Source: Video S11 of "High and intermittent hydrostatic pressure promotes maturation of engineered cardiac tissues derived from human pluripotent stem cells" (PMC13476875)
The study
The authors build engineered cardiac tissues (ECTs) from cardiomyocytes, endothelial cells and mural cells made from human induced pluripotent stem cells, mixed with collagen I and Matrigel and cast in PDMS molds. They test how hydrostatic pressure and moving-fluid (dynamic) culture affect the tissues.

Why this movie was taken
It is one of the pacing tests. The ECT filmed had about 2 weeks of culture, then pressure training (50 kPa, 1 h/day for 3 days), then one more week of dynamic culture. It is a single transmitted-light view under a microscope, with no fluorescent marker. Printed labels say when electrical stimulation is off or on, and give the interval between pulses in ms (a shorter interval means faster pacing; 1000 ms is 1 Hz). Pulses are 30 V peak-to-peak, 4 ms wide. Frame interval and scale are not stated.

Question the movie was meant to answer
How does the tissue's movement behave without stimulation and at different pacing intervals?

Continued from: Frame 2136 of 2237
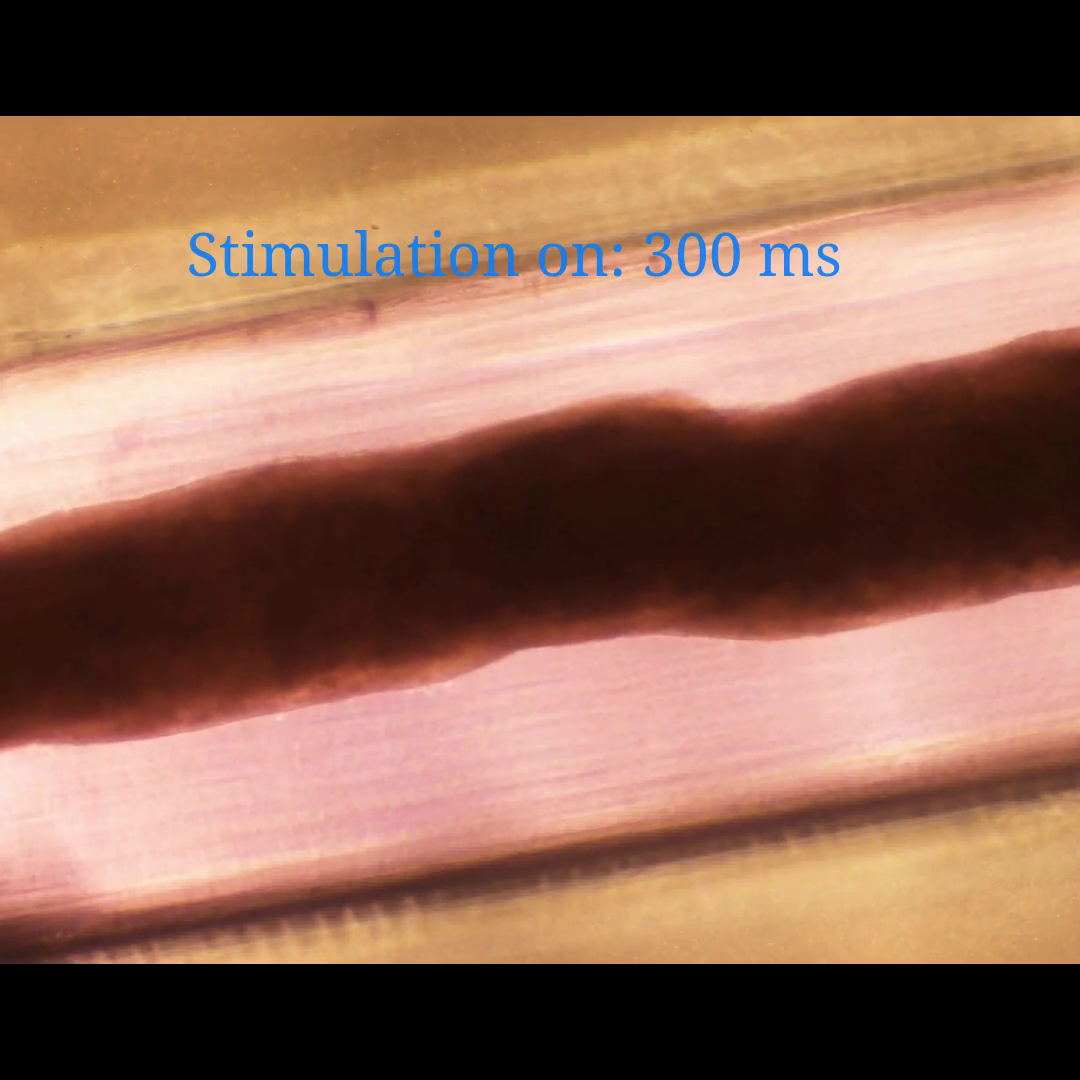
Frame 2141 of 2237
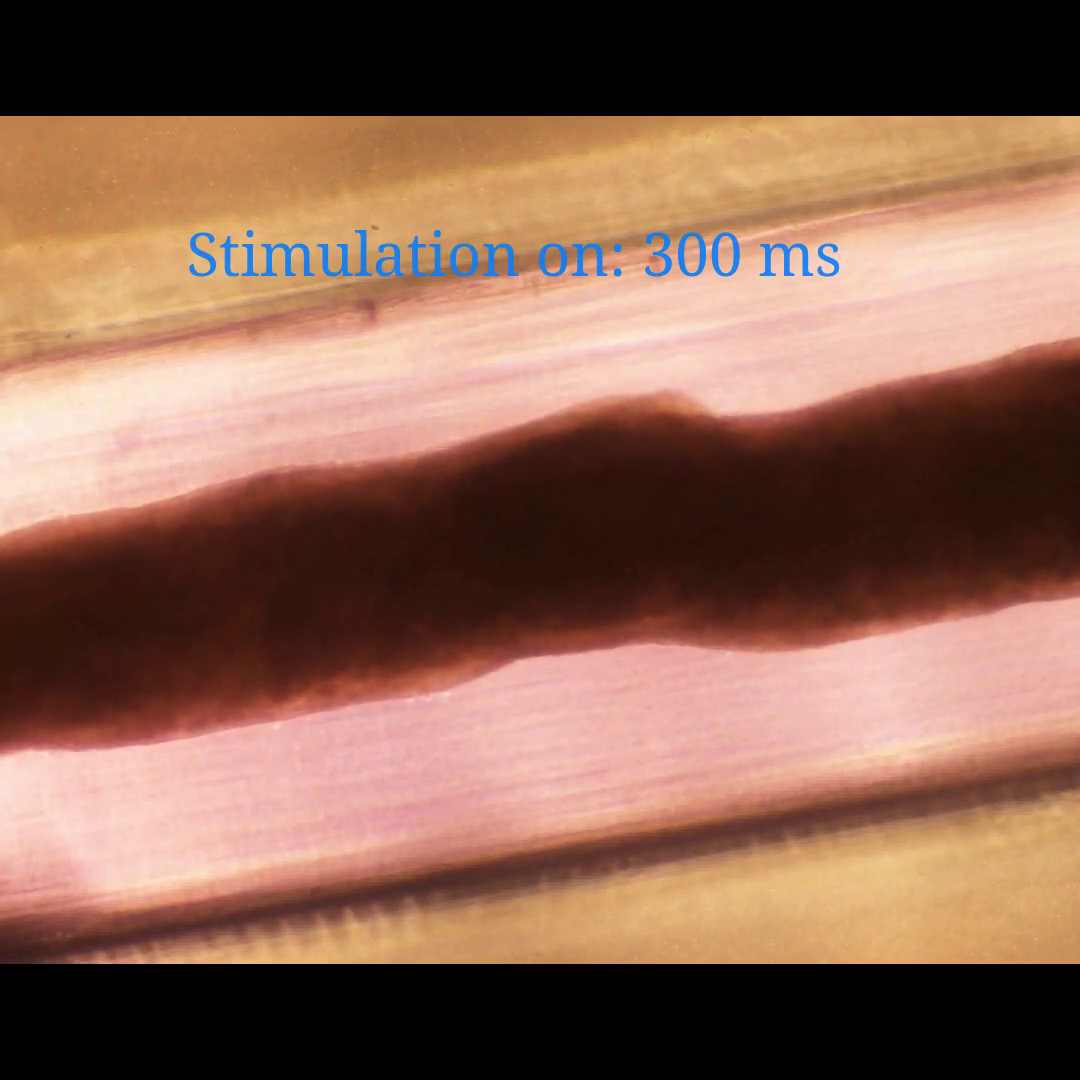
The cardiomyocytes produce another contraction about eight frames after the last, which suggests that the 300 ms train is driving them. Both margins shift away from the notched side by about 5% of the cord's width in the half beyond the notch, with little change in width, while the trough walls stay fixed. The cord is displaced by the frame before this one and holds nearly the same position now, so this is probably near the peak; its relaxation has not yet been seen.

Unpaced beats were separated by 32 frames or more, so two contractions this close fit pulse-triggered excitation and not intrinsic pacemaking. At 30 frames per second, eight or nine frames is 270–300 ms, close to one beat per pulse.

The opposite half shifts strongly as well, about four-fifths as far beside the shoulder and half as far at its distant end. In the slower trains that end hardly moved, so more of the cord is now being displaced. Recruitment of more force along the cord could do this, or a mechanical swing of the whole cord.

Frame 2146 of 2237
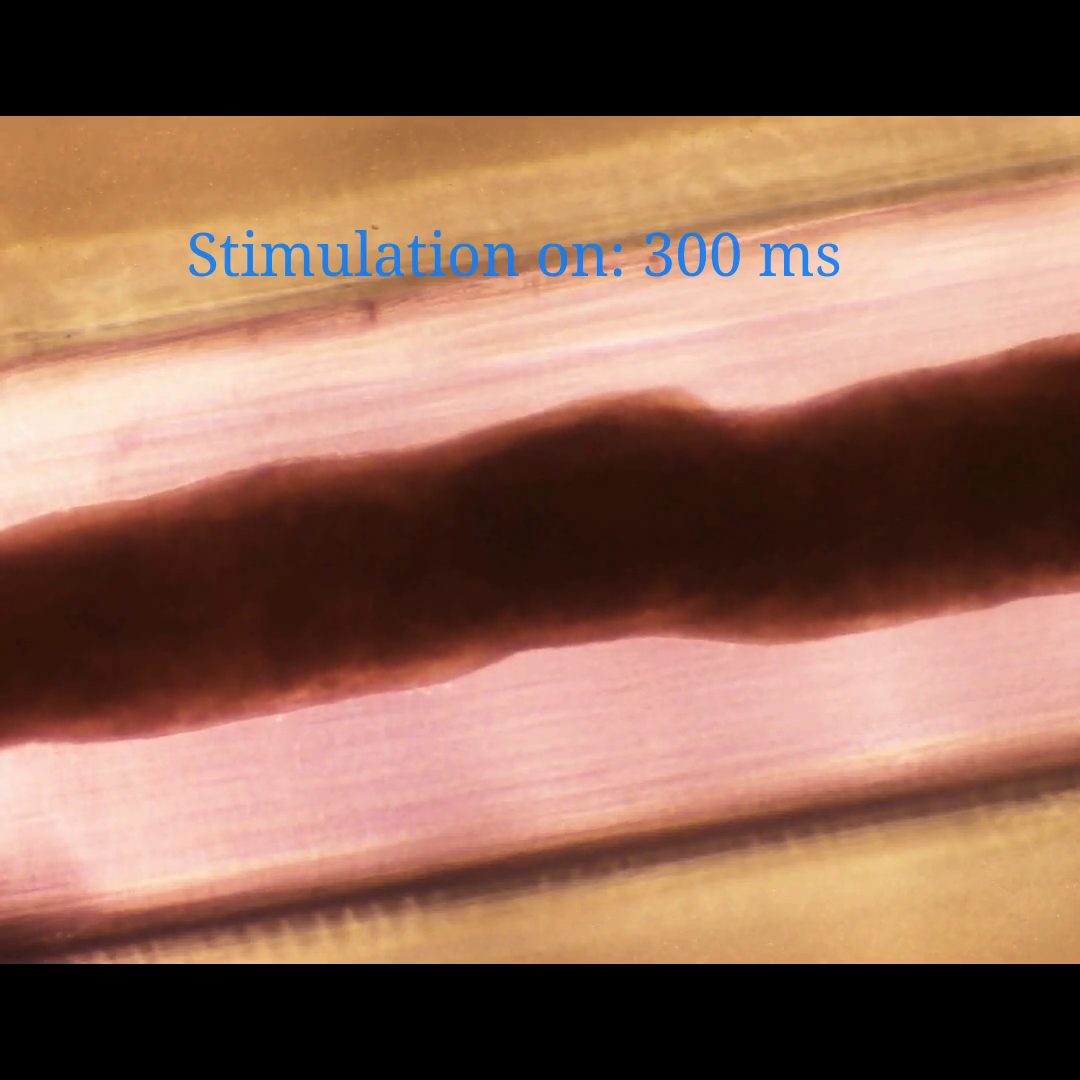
The cardiomyocytes relax from the second contraction, but not evenly along the cord. The opposite half goes back to rest or close to it, while the end beyond the notch has come back less than half the way and is still displaced by about 3% of the cord's width. The trough walls stay fixed and the width hardly changes. Most of the return happens within the first two frames, after which the cord stays in nearly the same place.

The prompt return of the opposite half fits rapid calcium removal by SERCA and the sodium-calcium exchanger, releasing the crossbridges before the next beat. The lag beyond the notch could mean slower relaxation there, a later start of its contraction, or a free-moving end that follows the rest mechanically. Relaxation at 300 ms is therefore complete in one region and incomplete in another at the same moment, so a single site on the cord cannot stand for the whole tissue.

The two displacements lie eight or nine frames apart, close to 300 ms at 30 frames per second, which favours one beat per pulse. Two beats cannot establish a steady rhythm.

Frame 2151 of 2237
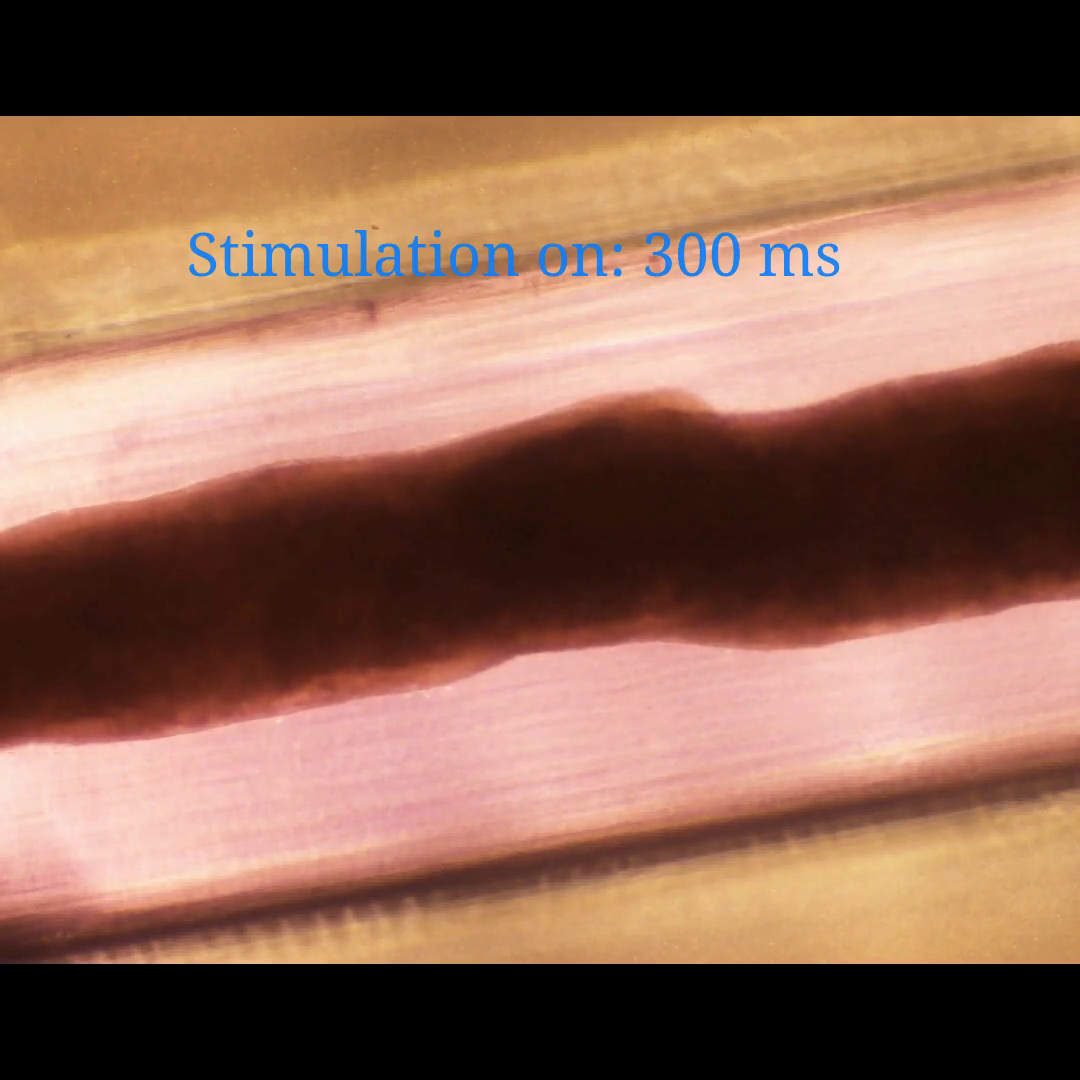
The cardiomyocytes start a third contraction soon after the second. Both margins again move away from the notched side with little change in width, while the trough walls stay fixed. The opposite half goes from rest to a near-full displacement within about three frames, and tissue at the notch makes most of its shift in the first two, whereas the end beyond it, never fully relaxed, is still moving outward in the next three.

This order may be mechanical, with the cord bending first near its shoulder and dragging its freer end. Slow conduction is also possible: in rings of human iPSC-derived cardiomyocytes, waves travel at only about 2–6 cm per second (PMC7070090), so crossing a few millimetres would take a few frames. Field pulses moved the cord nearly as one in the slower trains, so if conduction is involved, some tissue is probably still refractory when the pulse arrives and is excited later by its neighbours.

The three displacements begin eight or nine frames apart, close to 300 ms at 30 frames per second, which supports one beat per pulse in this stretch over slow intrinsic pacemaking.

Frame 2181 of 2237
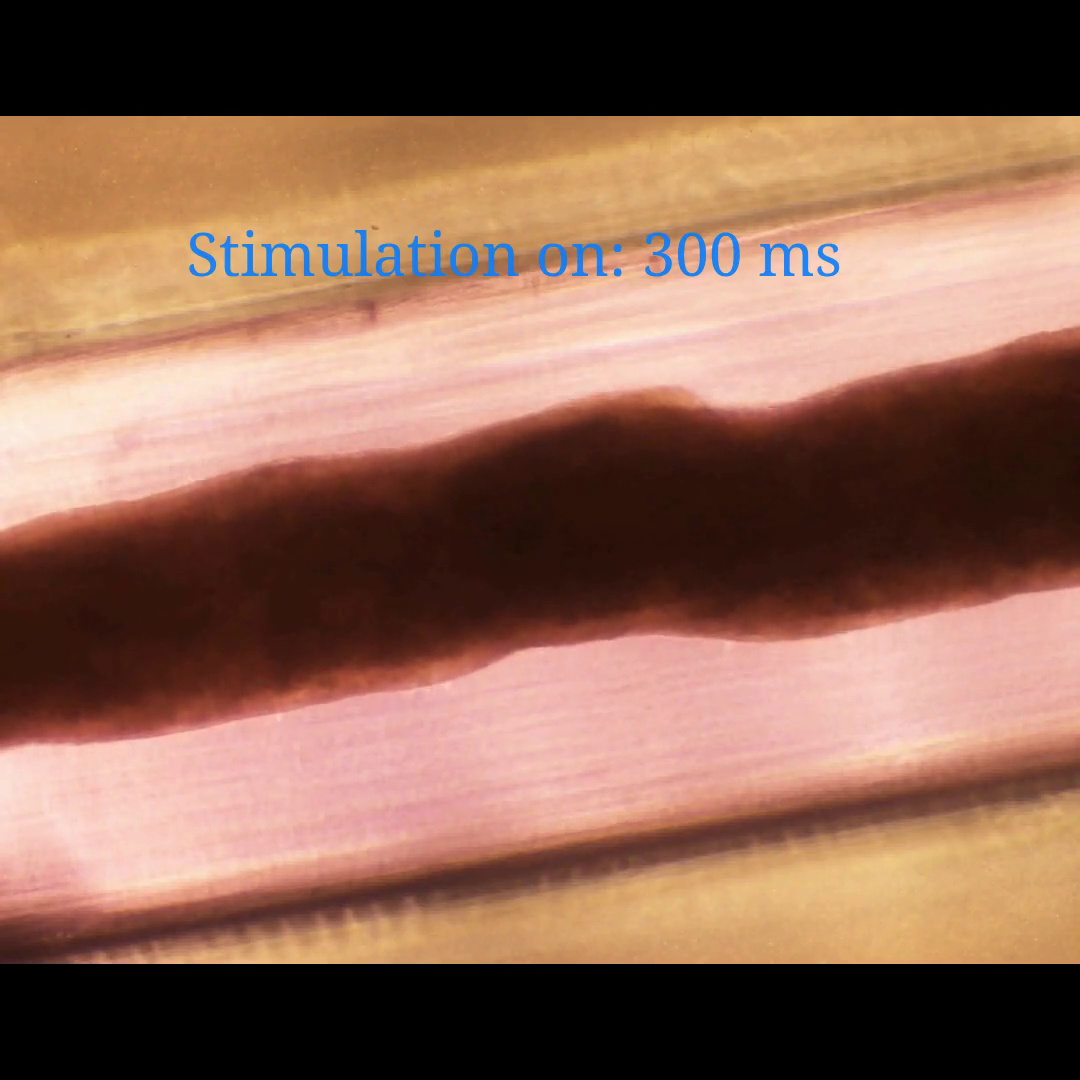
The cardiomyocytes relax from the third contraction and keep beating through the 300 ms train, with the cord near its resting position now. The half beyond the notch returns toward the notched side over about ten frames. It then swings out twice more, to about 4% and 5% of the cord's width, and comes back close to rest after each, while the trough walls stay fixed. Both margins move together in these swings, so this is movement of the tissue and not a change in its edge.

These swings are as large as, or not much smaller than, the earlier ones at this rate, and larger than any unpaced beat, so the beats are not fading. Their spacing is uneven, about 12 and then 8 frames, and the opposite half is still partly displaced at one moment when the end beyond the notch is at rest. The two halves are therefore out of step, which would fit local dropped or delayed responses to some pulses, or mechanical interference as the cord swings.

The repeated returns close to rest suggest that SERCA and the sodium-calcium exchanger still clear enough calcium to prevent progressive contracture.

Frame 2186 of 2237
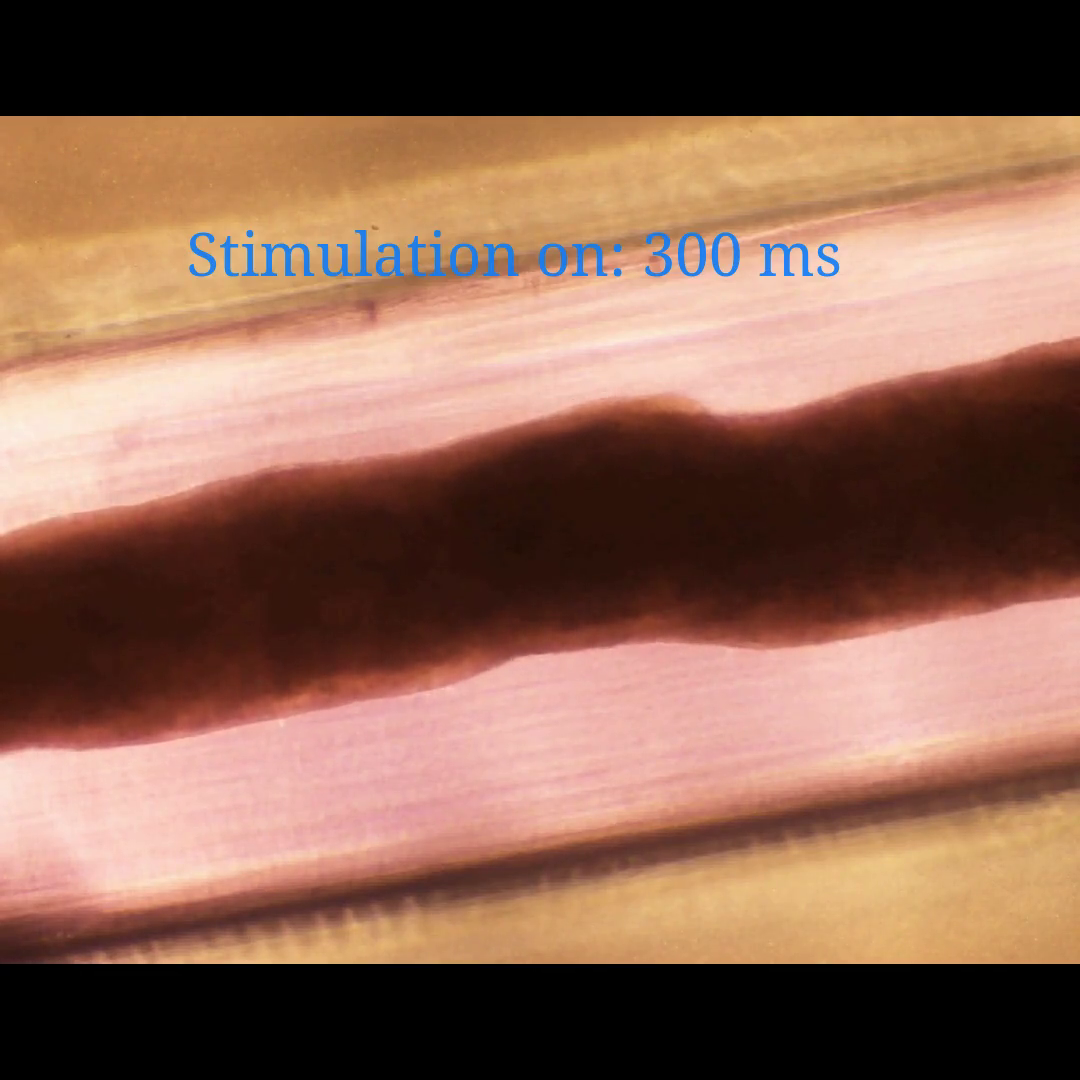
The cardiomyocytes contract again under 300 ms pacing. Starting near rest, the cord's half beyond the notch moves away from the notched side, covering nearly all of the distance within two frames, then sits in almost the same place three frames later. The opposite half moves out too, including its distant end, so here the whole cord responds together. Both margins shift with little change in width while the trough walls stay fixed. Such a quick, shared onset fits synchronous excitation by the field, calcium release and force development along the tissue. The current position is probably near the peak, and relaxation is not yet shown.

This onset falls about 35 frames after the third contraction began, consistent with four cycles of nearly nine frames, or 1.2 s at 30 frames per second. The pulses therefore probably still set the rhythm, even though the swings between were uneven.

The displacement, about 4–5% of the cord's width, remains well above that of unpaced beats. Axial shortening with sideways bending is still the likeliest mechanism.

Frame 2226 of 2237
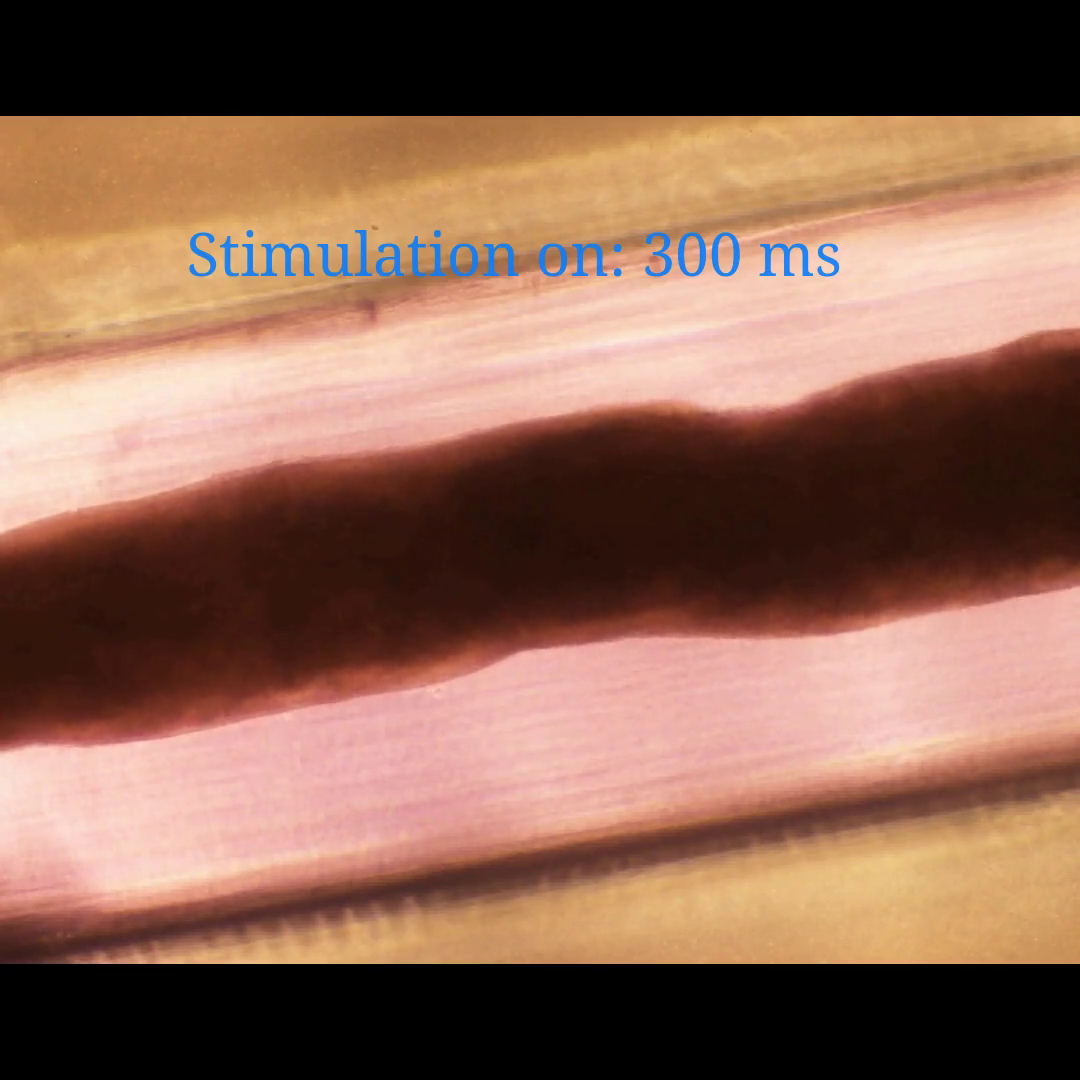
The cardiomyocytes keep beating for most of this stretch, and then the cord falls quiet. The opposite half continues to swing out about every eight or nine frames until about frame 2213, so it still follows the 300 ms pulses. The end beyond the notch moves more weakly and relaxes less between beats than before, staying about 2–4% of the cord's width from rest.

The pattern then breaks. The opposite half settles near rest and misses the next expected contraction, and the end beyond the notch, after a last swing near frame 2217, relaxes and is close to rest now. The shoulder alone still moves: its crest dips and looks softer while the rest of the cord is relaxed, so the cord is narrower there. This may be a contraction confined to the region that led the unpaced beats, without spreading. Local rolling of the cord could look similar.

The missing response could be a dropped beat, with cells still refractory when the pulse arrived. Alternatively, the pulses may already have stopped: in earlier trains beating ended up to about 28 frames before the label changed, and here the label still reads on. Either way, the full return again argues against contracture.

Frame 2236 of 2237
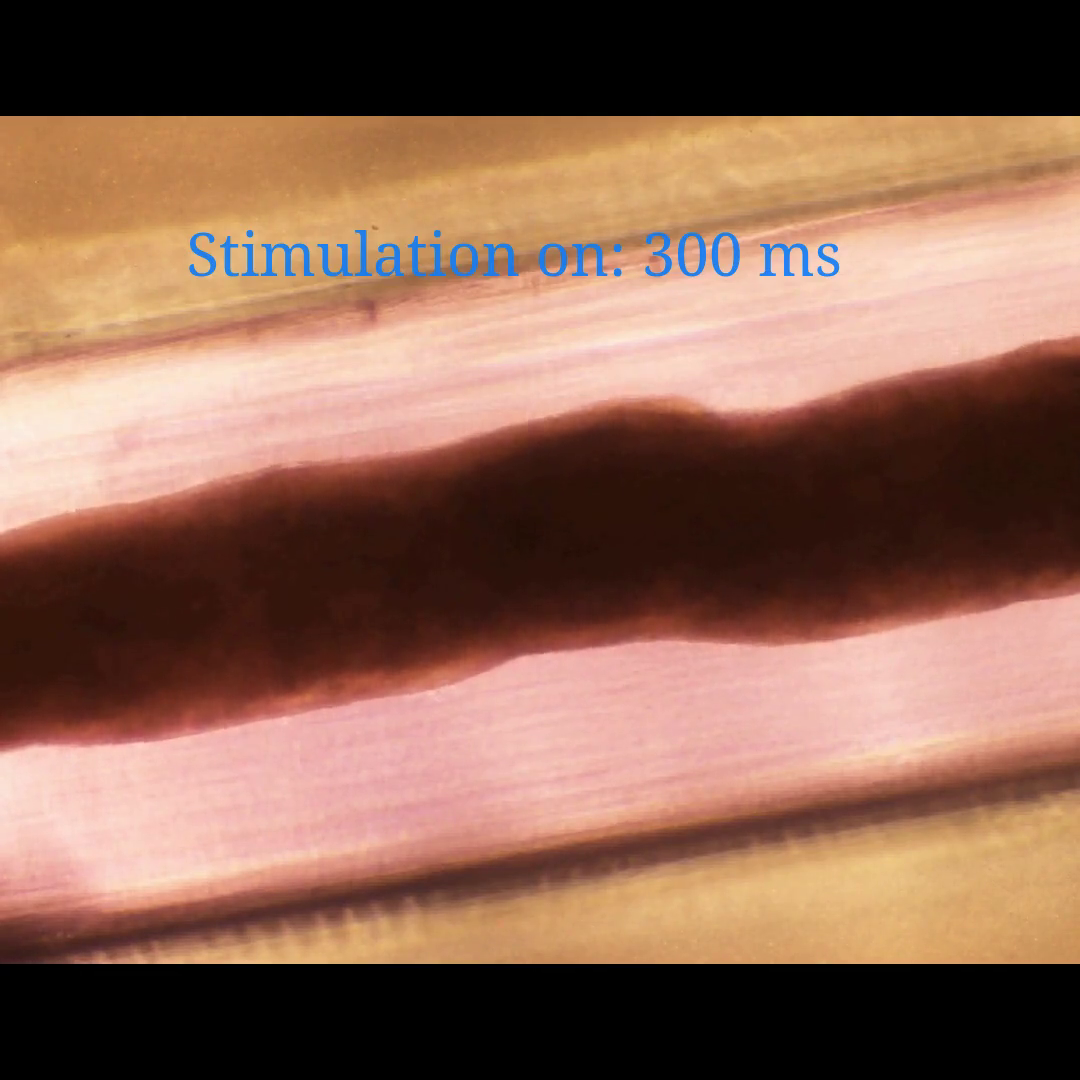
The cardiomyocytes develop force once more as the movie ends, after a longer rest than any since the start of the 300 ms train. The whole cord, including the shoulder, is at rest in the first frames. Then the shoulder moves first, and by the end most of the cord has swung away from the notched side, by nearly 4% of its width beyond the notch. That is larger than an unpaced beat, but the swing takes about eight frames to build, where the fastest 300 ms beats took four or fewer. It peaks at the end or later, about 20 frames after the previous one.

This beat resembles the spontaneous ones. The shoulder leads, and the distant end of the opposite half hardly moves, whereas in most 300 ms beats that end swung clearly. It may therefore be a spontaneous contraction after the pulses ended, the label lagging as in earlier trains. A paced beat following one or two missed pulses is the alternative, and the movie stops too soon to decide.

The cord returned fully to rest just before this contraction, so 300 ms pacing left no lasting contracture at that point.

